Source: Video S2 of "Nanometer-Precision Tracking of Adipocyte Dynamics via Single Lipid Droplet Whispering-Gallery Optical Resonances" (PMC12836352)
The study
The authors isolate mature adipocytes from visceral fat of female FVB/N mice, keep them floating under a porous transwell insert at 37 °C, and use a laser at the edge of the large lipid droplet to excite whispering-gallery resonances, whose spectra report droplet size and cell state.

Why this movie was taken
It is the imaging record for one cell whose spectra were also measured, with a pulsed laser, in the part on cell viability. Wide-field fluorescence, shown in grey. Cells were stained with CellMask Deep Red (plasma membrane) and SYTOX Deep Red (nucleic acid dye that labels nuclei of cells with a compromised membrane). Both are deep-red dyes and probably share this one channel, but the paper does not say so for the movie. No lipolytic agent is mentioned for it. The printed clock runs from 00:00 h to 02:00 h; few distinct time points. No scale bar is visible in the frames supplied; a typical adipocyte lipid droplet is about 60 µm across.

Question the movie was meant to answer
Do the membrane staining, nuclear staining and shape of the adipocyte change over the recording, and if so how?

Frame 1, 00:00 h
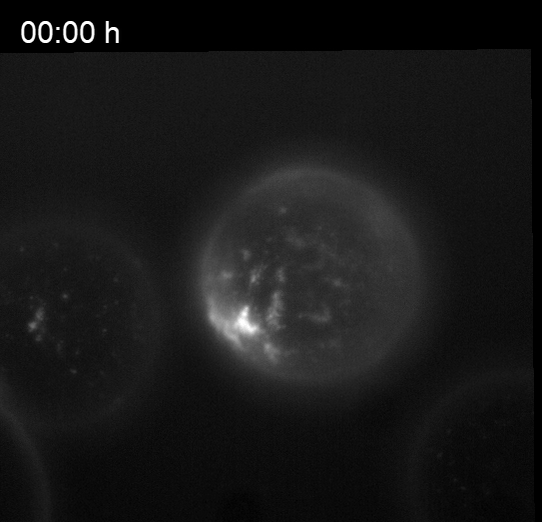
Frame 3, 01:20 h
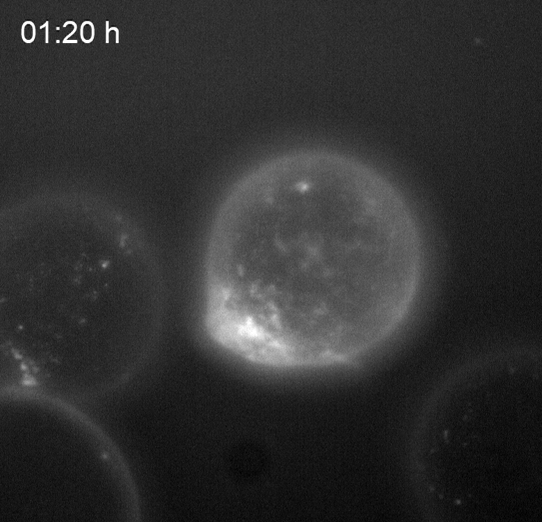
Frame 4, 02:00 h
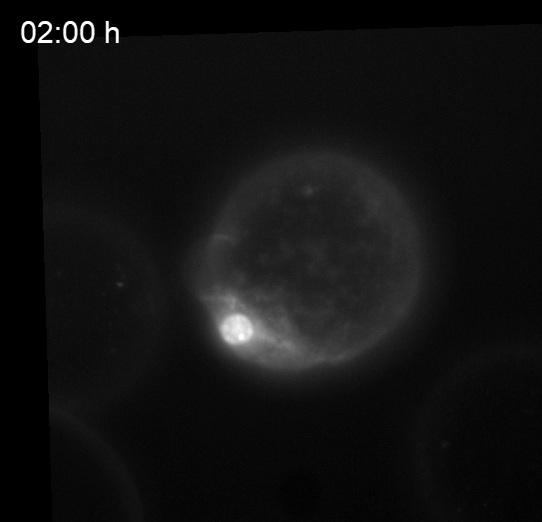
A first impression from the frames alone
The outline deforms before the nucleus stains, and the flank that straightens is where the blister later lifts. Seen: by 01:20 h the cap is a shoulder and the flank beside it runs nearly straight instead of following the droplet's curve, with no distinct stained nucleus. By 02:00 h the nucleus is bright and a blister stands on that same flank. The notes place the first bulge at 00:40 h. Inference: local detachment of membrane and cortex from the droplet may come before dye permeability and mark where the blister will form, giving a shape warning of death. The cell's roll and the 40-minute gaps limit the claim.

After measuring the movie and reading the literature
Dying fat cell bulges before its nucleus stains
In one mouse fat cell that later died, the outline over the nuclear region stood out as a bulge by 40 minutes, two images before the nucleus took up the death dye, and a blister later rose beside the bulge, although whether the bulge newly formed or partly rolled into view is not settled.

A fat cell is a thin skin of cytoplasm stretched round one oil drop, with the nucleus squeezed into a thicker cap. The movie shows how that skin failed in one laser-probed cell, in six images 40 minutes apart. Everything below is one dying cell.

What went against the finding comes first. The straight flank at 01:20 is the tangent leaving the shoulder, at azimuth 150-172 degrees. Under the later blister crest (174-178 degrees) the outline still hugged the droplet within a pixel, so detachment there is not shown. The shoulder's other side is also flattened and never blisters: one of two. And the cell rolls about 10 degrees in each early step. A simulation of that roll shows that a bump facing 60-80 degrees from the viewer should already have protruded 5-15 pixels at 00:00, which was not measured; but a tall bump facing about 50 degrees would have been hidden and fits all three frames. I judge that less likely, because it must be nearly three times taller than it looks and the nucleus later lies nearer the rim, but it is not excluded.

What holds is the order. The outline has a shoulder of 14 pixels at 00:40 and 18.5 at 01:20 (about 3 um), many times contour noise, while the visible arc of a neighbour stays within about 3 pixels. No nucleus is detectable in these frames; one at 10-20% of the later strength would have been. At 02:00 the nucleus is bright and a blister stands beside the shoulder. One blister foot stays at the shoulder's edge while the other advances about 15 degrees.

Cause is untested. The medium was exchanged four times after staining, so visible staining may lag permeability. The pump spot is not marked, and the paper's own dose map points the lower pulsed dose at the photoablation band.

For the paper, the useful point is narrow. Fig 4b uses this cell and stamps 1.4 h 'NO visual change', yet its 0.8 h and 1.4 h panels both carry the shoulder, and the rounder 00:00 frame is omitted. In this one of three Fig 4 cells the shouldered outline is no later than lasing onset. 'Partial LD release' is also unproven here, since the droplet ring keeps its radius within about 1%.

Swelling before DNA-dye entry, and ballooning around it, are established in dying macrophages. This is one adipocyte case of a known kind and a doubt about one figure label. It is not evidence for a shape warning of death.

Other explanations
1) Pre-existing bump rolled into profile. For: measured roll; simulated tall bump at about 50 deg fits frames 1-3; for most orientations roll alone accounts for most or all of the 14 to 18.5 px rise from frame 2 to 3. Against: needs about 50 px true height and an orientation unlike that of the later nucleus. About 0.35 for the shoulder as a whole.
2) Dye entry earlier than visible staining. For: 15 min staining then four medium exchanges, so free SYTOX may be scarce; staining below 10-20% is invisible. Against: abrupt change between 01:20 and 02:00. About 0.35 that permeability overlapped the shoulder stage.
3) Pulsed-laser injury set the bulge or blister site. For: pulsed laser used for Fig 4; in Fig S7 the arrow from the lower pulsed dose (up to 500 nJ) also points at the photoablation band. Against: pump spot not shown for this cell; authors state lower doses minimise risk. About 0.3; untestable here.
4) Blister is extruded droplet lipid, as the paper's 'partial LD release' suggests. Against: droplet ring continuous beneath it, R unchanged within about 1%. For: a 1% radius change is about 3% of volume, comparable to a small blister, and no droplet channel is shown. About 0.25.
5) Glare, scaling or contour artefact for frames 2-3. Against: visible by eye, stable over three smoothings, 10-25 times noise, absent on a neighbour. About 0.03.
Rivals 2-4 can be true together with the best explanation.

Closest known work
Nearest: PMC6294780 (passages opened). Single macrophages in pyroptosis swell up to about 10 min before Sytox Green entry; in necroptosis balloon-like protrusions are concomitant with integrity loss. Same: shape change before the DNA dye, ballooning around permeabilisation. Differs: macrophages, global swelling, 1.5-3 min sampling, no lipid droplet, no local shoulder. Left as new: one adipocyte with a local shoulder over the nuclear cap before staining and a blister beside it.
PMC12836352 (source, opened): same cell; reports rupture and staining, labels the pre-stain image unchanged.
PMC5532237 (passages opened): Dictyostelium blebs prefer concave regions flanking protrusions. Same: blister at a concave foot. Differs: migrating live cells, very fast blebs; here only 1 of 2 feet blistered.
PMC10657445 (passages opened): NINJ1 activated by cell swelling to permeabilise the membrane; no shape map.
PMC12095275 (passages opened): liposecretion, a membrane-coated droplet expelled from a living adipocyte; here the droplet stays and the nucleus stains.
No paper on the order of shape change and dye entry in primary adipocytes surfaced in the title/abstract searches; the search is limited.

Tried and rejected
Weak-edge tracer and dynamic-programming log-edge tracer failed on frames 1-3; early-frame numbers discarded. Lightest smoothing of the final tracer failed on frame 1. Wide-arc (150-190 deg) flank curvature rejected because it mixes in the shoulder tail; 30-deg arcs used. Simple disc/ring ratio for the nucleus rejected because frame 1's bright patch scores 1.71. My earlier hand calculation that roll should leave +10 to +16 px at 00:00 was replaced by a simulation, which widens this to 0 to +24 px depending on orientation, so the roll rival was raised from 0.25 to 0.35. Neighbour fit in frame 6 failed. Absolute brightness over time not used (display scaling). Movie S1 not usable as a control. Could not be run: finer sampling, 3D, cortex label, pump position, other dying cells over time.

